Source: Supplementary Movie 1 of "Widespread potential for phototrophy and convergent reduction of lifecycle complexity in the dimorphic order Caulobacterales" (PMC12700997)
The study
The authors compare genomes across the order, which includes the model bacterium Caulobacter crescentus, and film a few species growing. In C. crescentus, each division gives a motile swarmer cell and a sessile stalked cell, and the swarmer must differentiate before it can reproduce.

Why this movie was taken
It is one of three time-lapses (the others show Escherichia coli and C. crescentus) used to track two successive rounds of division. It shows Phenylobacterium immobile strain E(T), a soil isolate described as immotile, on an R2A 1% agarose pad at 30 °C. Phase contrast, 100× objective, no fluorescent marker; cells look dark on grey. Panel a: one starting cell, the one used in the paper's figure. Panel b: three additional starting cells. The black area under panel a is empty canvas. One image every 5 min; the printed clock (h:min:s) runs from 00:00:00 to 33:15:00. Playback 18 frames/s (1.5 h/s). Scale bars 1 µm.

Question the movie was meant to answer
After a cell divides, when does each of its two daughter cells divide, and how do the two compare?

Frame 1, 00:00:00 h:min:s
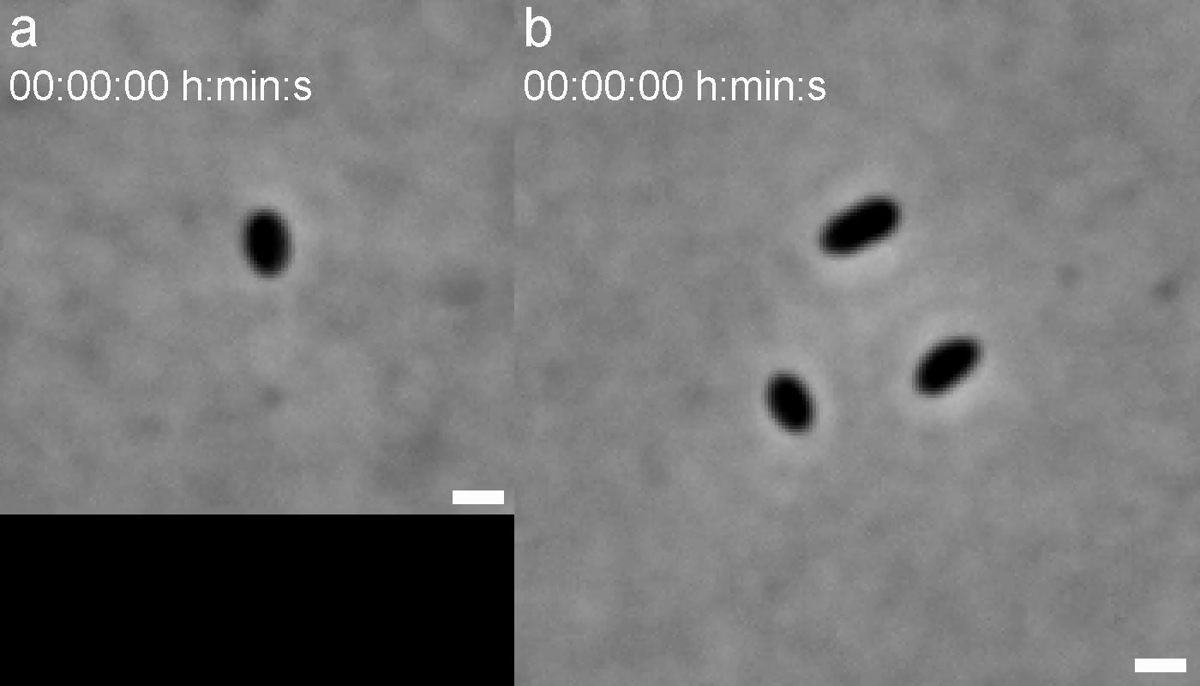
Each dark body is a single *Phenylobacterium immobile* cell, a Gram-negative rod that must enlarge its envelope, copy and segregate its chromosome, and build a division septum, a step that in most bacteria depends on the tubulin homologue FtsZ. In its relative *Caulobacter crescentus*, division is asymmetric: the stalked daughter can start replicating DNA at once, while in the swarmer the regulator CtrA blocks initiation until the cell sheds its flagellum and differentiates, so the swarmer divides later. *P. immobile* is described as immotile, so the experiment asks whether its two daughters still run on different schedules, or divide together as equivalent sisters would. Phase contrast reports cell mass and shape only; replication and CtrA stay invisible, so division times must stand in for them.

At the start, all four founders are isolated, short ovoid rods, about 1.2 to 1.7 µm long, with no clear constriction and no visible stalk, though a thin one could escape detection here. None is visibly dividing. The longest, the upper cell of the trio, is probably further through its cycle than its stubbier neighbours, but size at birth may also vary. One frame cannot show whether they are already growing or still adjusting to the fresh agarose pad.

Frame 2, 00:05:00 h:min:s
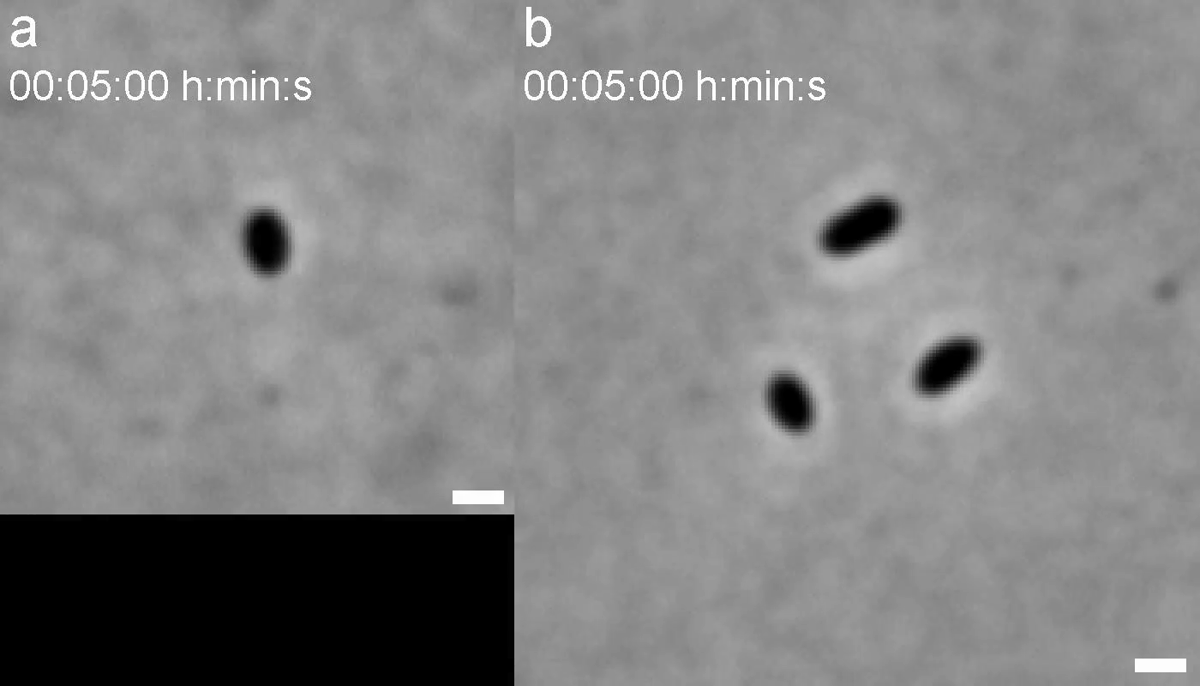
The four founders did not measurably grow, constrict or move in these five minutes: each keeps its length, outline and orientation. That is expected of a bacterium whose cycle probably lasts hours. A rod that doubles in, say, four hours would lengthen by only about 1 to 2% in this time, or some 20 to 30 nm, well below what a phase-contrast image can resolve. So the stillness cannot separate slow envelope growth from a true lag in which the cells are still adjusting their metabolism to the fresh R2A pad.

No cell shifts or turns, which fits the description of the strain as immotile but does not test it, because agarose pressed against a coverslip would pin even a flagellated swarmer. The slight brightening of the background is an illumination or focus change, not a loss of cell mass.

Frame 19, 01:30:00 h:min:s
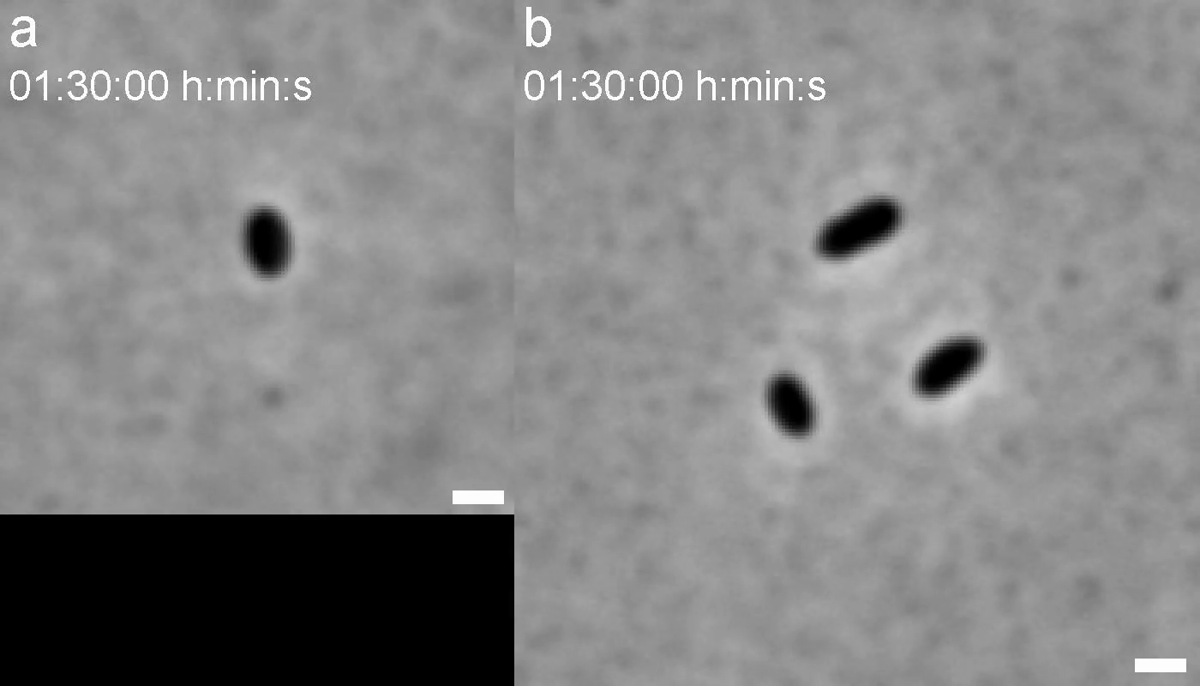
The four *P. immobile* cells are probably elongating, but very slowly. Over 85 minutes each gains roughly 0.1 µm, about 5 to 8% of its length, with little change in width. That is close to the resolution limit and a focus drift could contribute, but a gradual lengthening shared by all four cells favours real growth: new peptidoglycan and outer membrane inserted along the rod rather than swelling. Where the wall is being added cannot be read from unlabelled outlines.

The four-hour doubling used as an example earlier would have given nearly 30% elongation by now, so the cells are either still leaving a lag on the fresh pad or naturally slow. At this pace doubling would take well over ten hours; an accelerating rate would point to lag.

No cell has divided or gained a clear new constriction, even the longest, so the daughter comparison has not begun. Any chromosome replication under way would be invisible here.

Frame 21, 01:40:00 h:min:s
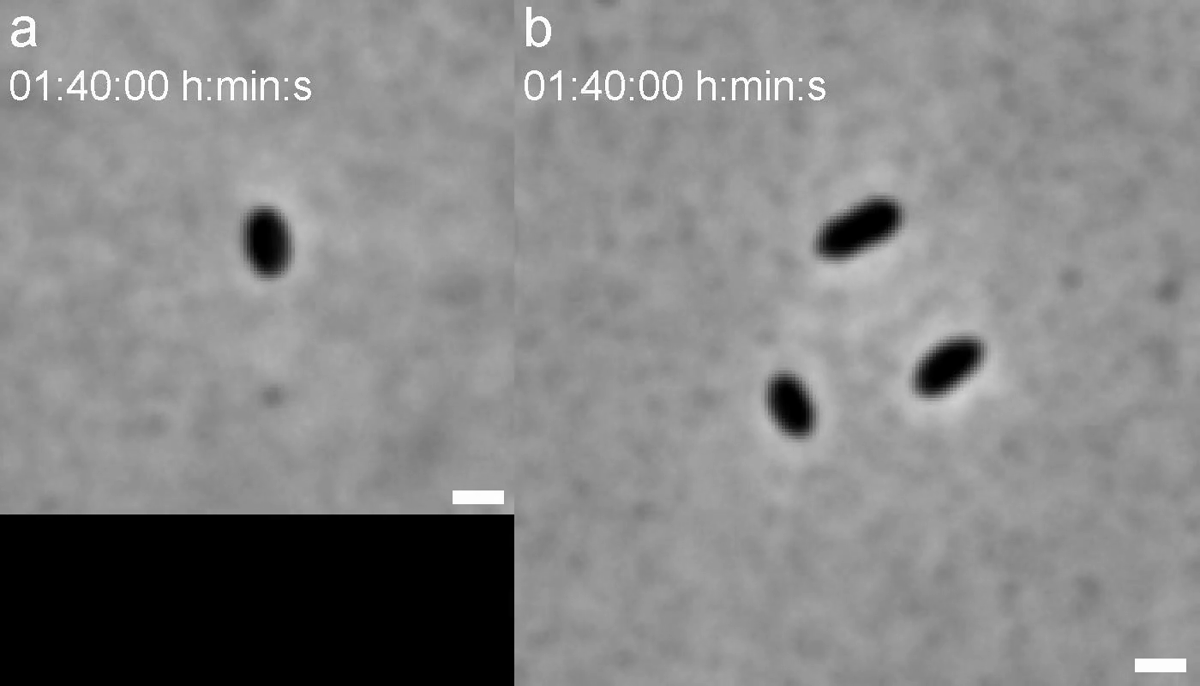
The four *P. immobile* cells show no measurable growth or division over these ten minutes; each keeps its length, width and orientation. At the slow rate estimated earlier, about 0.1 µm in 85 minutes, a cell would add only some 12 nm of length here, far below what phase contrast resolves. The stillness therefore fits continued slow envelope synthesis, but equally a pause, and it neither confirms nor excludes a lag that is ending. It does argue against a sudden switch to fast growth.

The longest cell of the trio has perhaps a hint of a shallower, less straight flank near its middle, where a division site might form, but this is no larger than the flicker between neighbouring images, so I would not call it constriction. No founder has yet produced daughters to compare.

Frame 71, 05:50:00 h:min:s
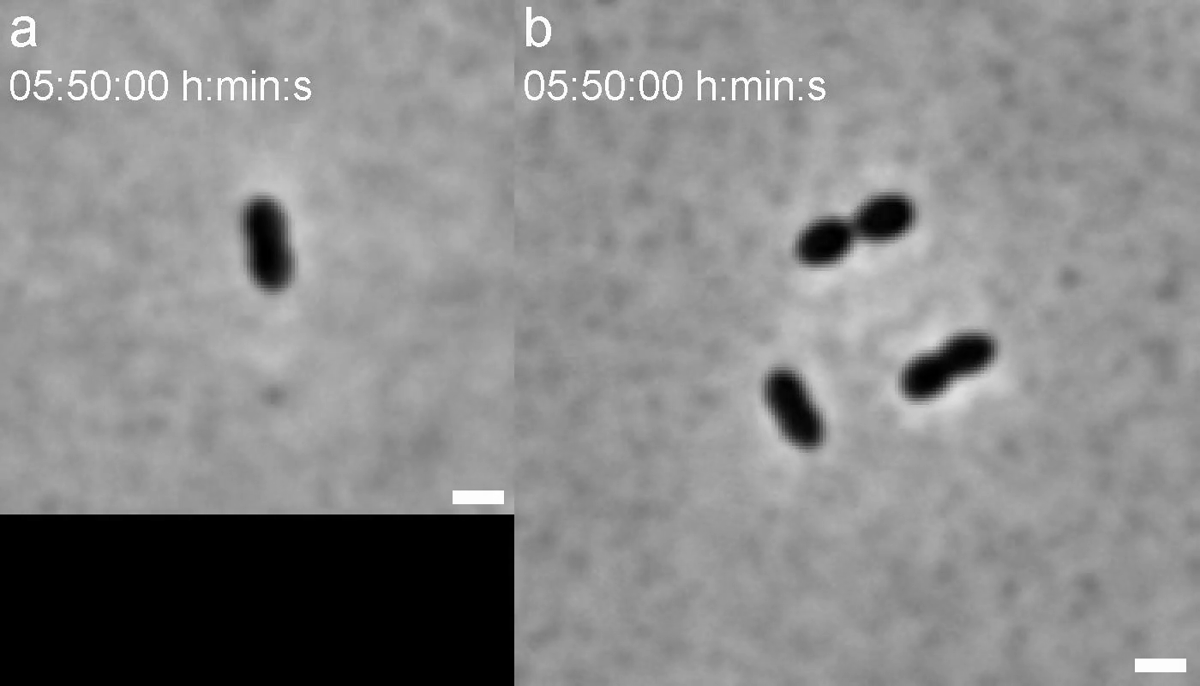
The founders are now clearly growing, and the longest of the trio has almost finished dividing. Each *P. immobile* cell lengthened by roughly 35% in just over four hours, at nearly constant width, implying a doubling time near nine and a half hours. That is faster than in the first 90 minutes, and suits recovery from a modest lag.

The longest cell showed a shallow waist by about 2:50 and a clear one by 3:45, which deepened until only a thin link joined two lobes about 1.2 µm long. Such steady pinching suggests septal wall synthesis, probably guided by FtsZ, with the outer membrane drawn inward alongside. Whether the cytoplasms are already separate is not visible.

Its right-hand neighbour formed a waist by about 5:10; the two shorter founders have at most shallow ones. This order supports the idea that the longest cell was furthest through its cycle. The lobes look nearly equal, but equal size does not guarantee equal timing.

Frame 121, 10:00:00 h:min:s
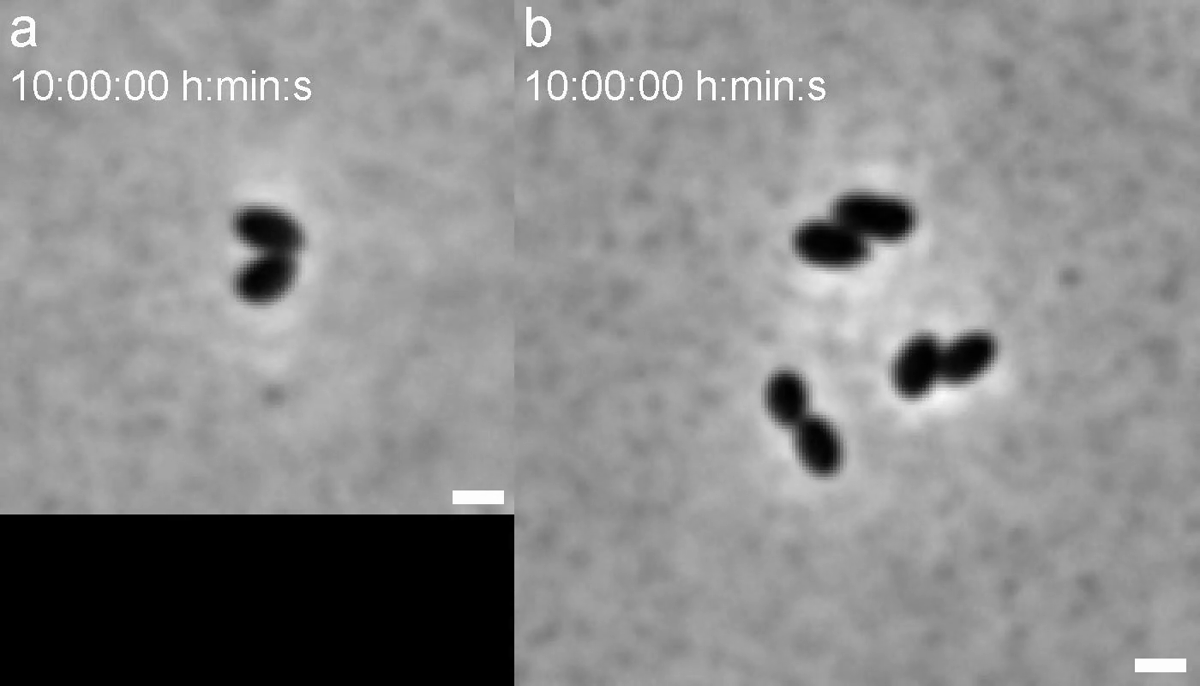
Cytokinesis has finished, or nearly so, in all four founders, so the sister comparison can begin. After hours of gradual pinching, three sister pairs swung out of line suddenly, each within one five-minute interval: the right-hand pair by 6:55, the upper pair by 7:05, and the panel a pair, still a straight thin-linked dumbbell at 8:05, as a V by 8:10. The lower-left founder pinched more slowly, was still thinly linked at 9:20 and is only slightly bent now, so its separation is uncertain.

The suddenness suggests that stress from growth against the agarose built up in a stiff envelope link, which then broke or yielded, probably on one side. Actinobacteria snap into a V within about 10 ms by mechanical rupture, but a survey did not find this in the proteobacteria it filmed (PMC4999543), and five-minute images cannot tell a snap from a slower swing. The sisters' staying in contact does not test motility.

Both daughters of the upper founder have lengthened from about 1.2 to roughly 1.4–1.5 µm, so neither pauses growth, though replication timing stays hidden. The lower-left sisters differ, roughly 1.0 against 1.2 µm, so near-equal lobes are not universal, and the larger may divide sooner. No daughter has clearly constricted yet.

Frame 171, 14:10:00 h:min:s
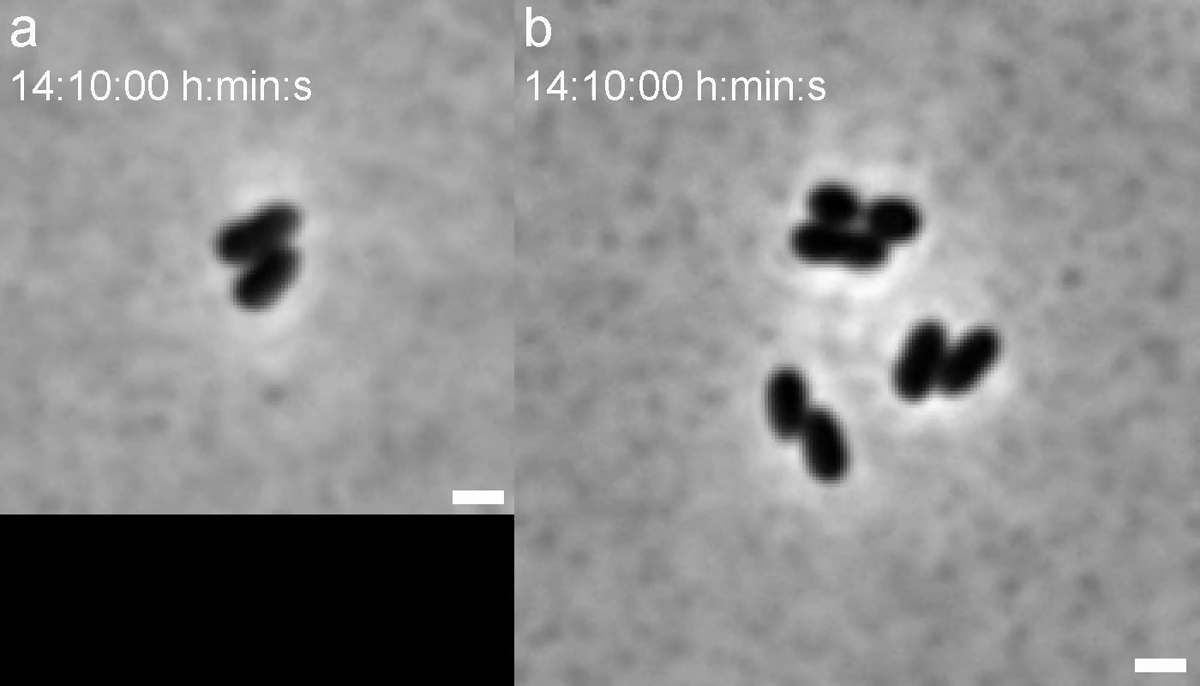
Second-round division has begun, and in the upper pair the two sister cells are not in step. The upper, slightly longer sister had a shallow waist by about 11:10 and was two nearly equal lobes by about 13:45, roughly eight hours after its mother reached the same two-lobed stage. Its sister began to narrow only around 13:15 and at 14:10 is still clearly joined, about two hours behind at the waist stage, although it kept elongating from about 1.5 to 1.9 µm. Continued growth with later constriction suggests its septum, and possibly its chromosome cycle, started later. A CtrA-like delay could do this, but so could a small size difference at birth or ordinary variability; one pair cannot decide.

The panel a sisters have swung side by side, and the upper, longer one shows a faint waist. The right-hand pair has also swung alongside, and both its sisters and the lower-left ones are still elongating without a clear waist. The smaller lower-left sister is growing steadily, so small birth size does not mean arrested growth.

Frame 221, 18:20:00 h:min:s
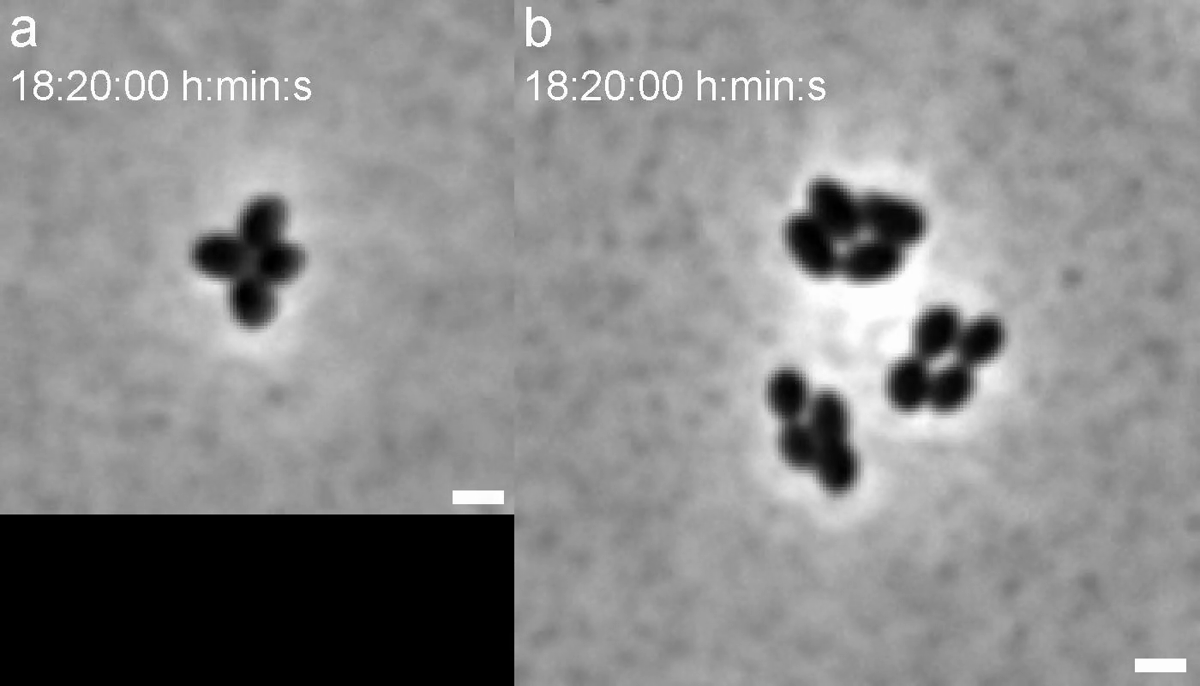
The second round of division is now complete or nearly so in seven of the eight daughters, and in two more families the sisters run closer together than in the upper pair. The panel a sisters became two lobes within about half an hour of each other, the upper first at about 16:15, and their progeny have splayed into a cross. The right-hand sisters were both two lobes by about 16:55, within some ten minutes of each other, although the left waist appeared first. Measured from their mothers' two-lobed stage, these cycles lasted roughly 9–10 hours. In the upper pair the late sister reached two lobes by about 15:10, nearly an hour and a half behind.

In the lower-left pair, the shorter sister pinched first: it is now two lobes on a thin link, while its longer sister has only a clear waist. That goes against my suggestion that the larger might divide sooner, so length alone does not set the order. Small staggers argue against a long, obligatory swarmer-like delay, but a modest difference in replication timing remains possible. The upper family's granddaughters are already lengthening.

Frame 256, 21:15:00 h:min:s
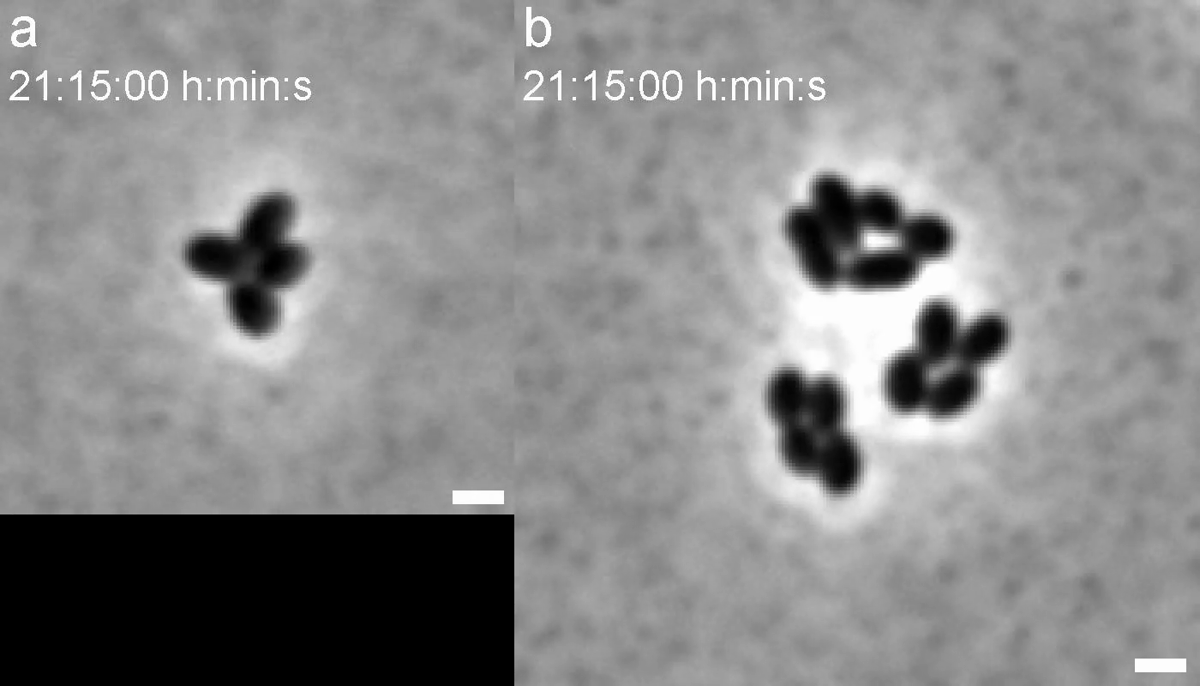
The last daughter has now completed its second-round pinch, and a third round has begun in the upper family. In the lower-left family, the longer sister's waist deepened quickly into two lobes by about 18:50. Its delay behind the shorter sister was therefore a little under an hour, short against a 9–10 h cycle and again unlike a long obligatory swarmer phase.

In the upper family, the right-hand granddaughter developed a waist from about 19:20 and by about 21:00 was two rounded lobes on at most a thin link. It is one of the two progeny of the earlier-dividing sister, so its cycle took only about 7 h, and early division carried over to the next generation. Its own sister, at upper left, is still elongating without a clear waist, so this lineage is again out of step. The left-hand cell may be starting to constrict.

The panel a and right-hand granddaughters are lengthening without clear waists, so none shows a growth arrest after birth. Size or replication-timing differences could explain the staggers.

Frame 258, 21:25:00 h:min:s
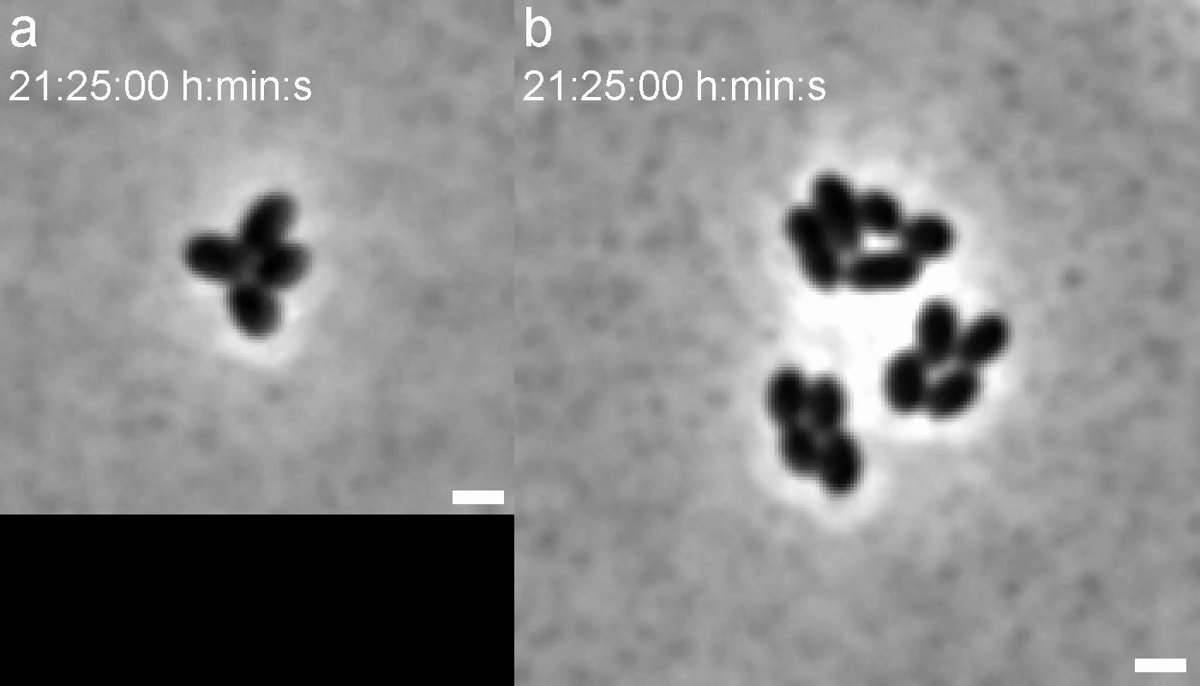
None of the *P. immobile* cells visibly advanced in their cycle over these ten minutes: no new waist appears, no linked pair swings apart, and every cell keeps its place against its relatives. With cycles of roughly 7–10 hours, a 1.5 µm cell should add only about 20 nm of length in this time, too little to resolve, so the stillness fits continued slow wall synthesis and is not evidence of arrest. The brief paling of the panel a family at 21:20 reverses by 21:25 and affects all four cells together, so it reflects focus or illumination rather than lost cell mass.

In the upper family, the two rounded lobes of the early divider have not moved further apart, so whether a last envelope link remains is still open. The left-hand cell's possible constriction has not deepened measurably, and the long lower cell keeps even flanks. The stagger within this family therefore stands as before.

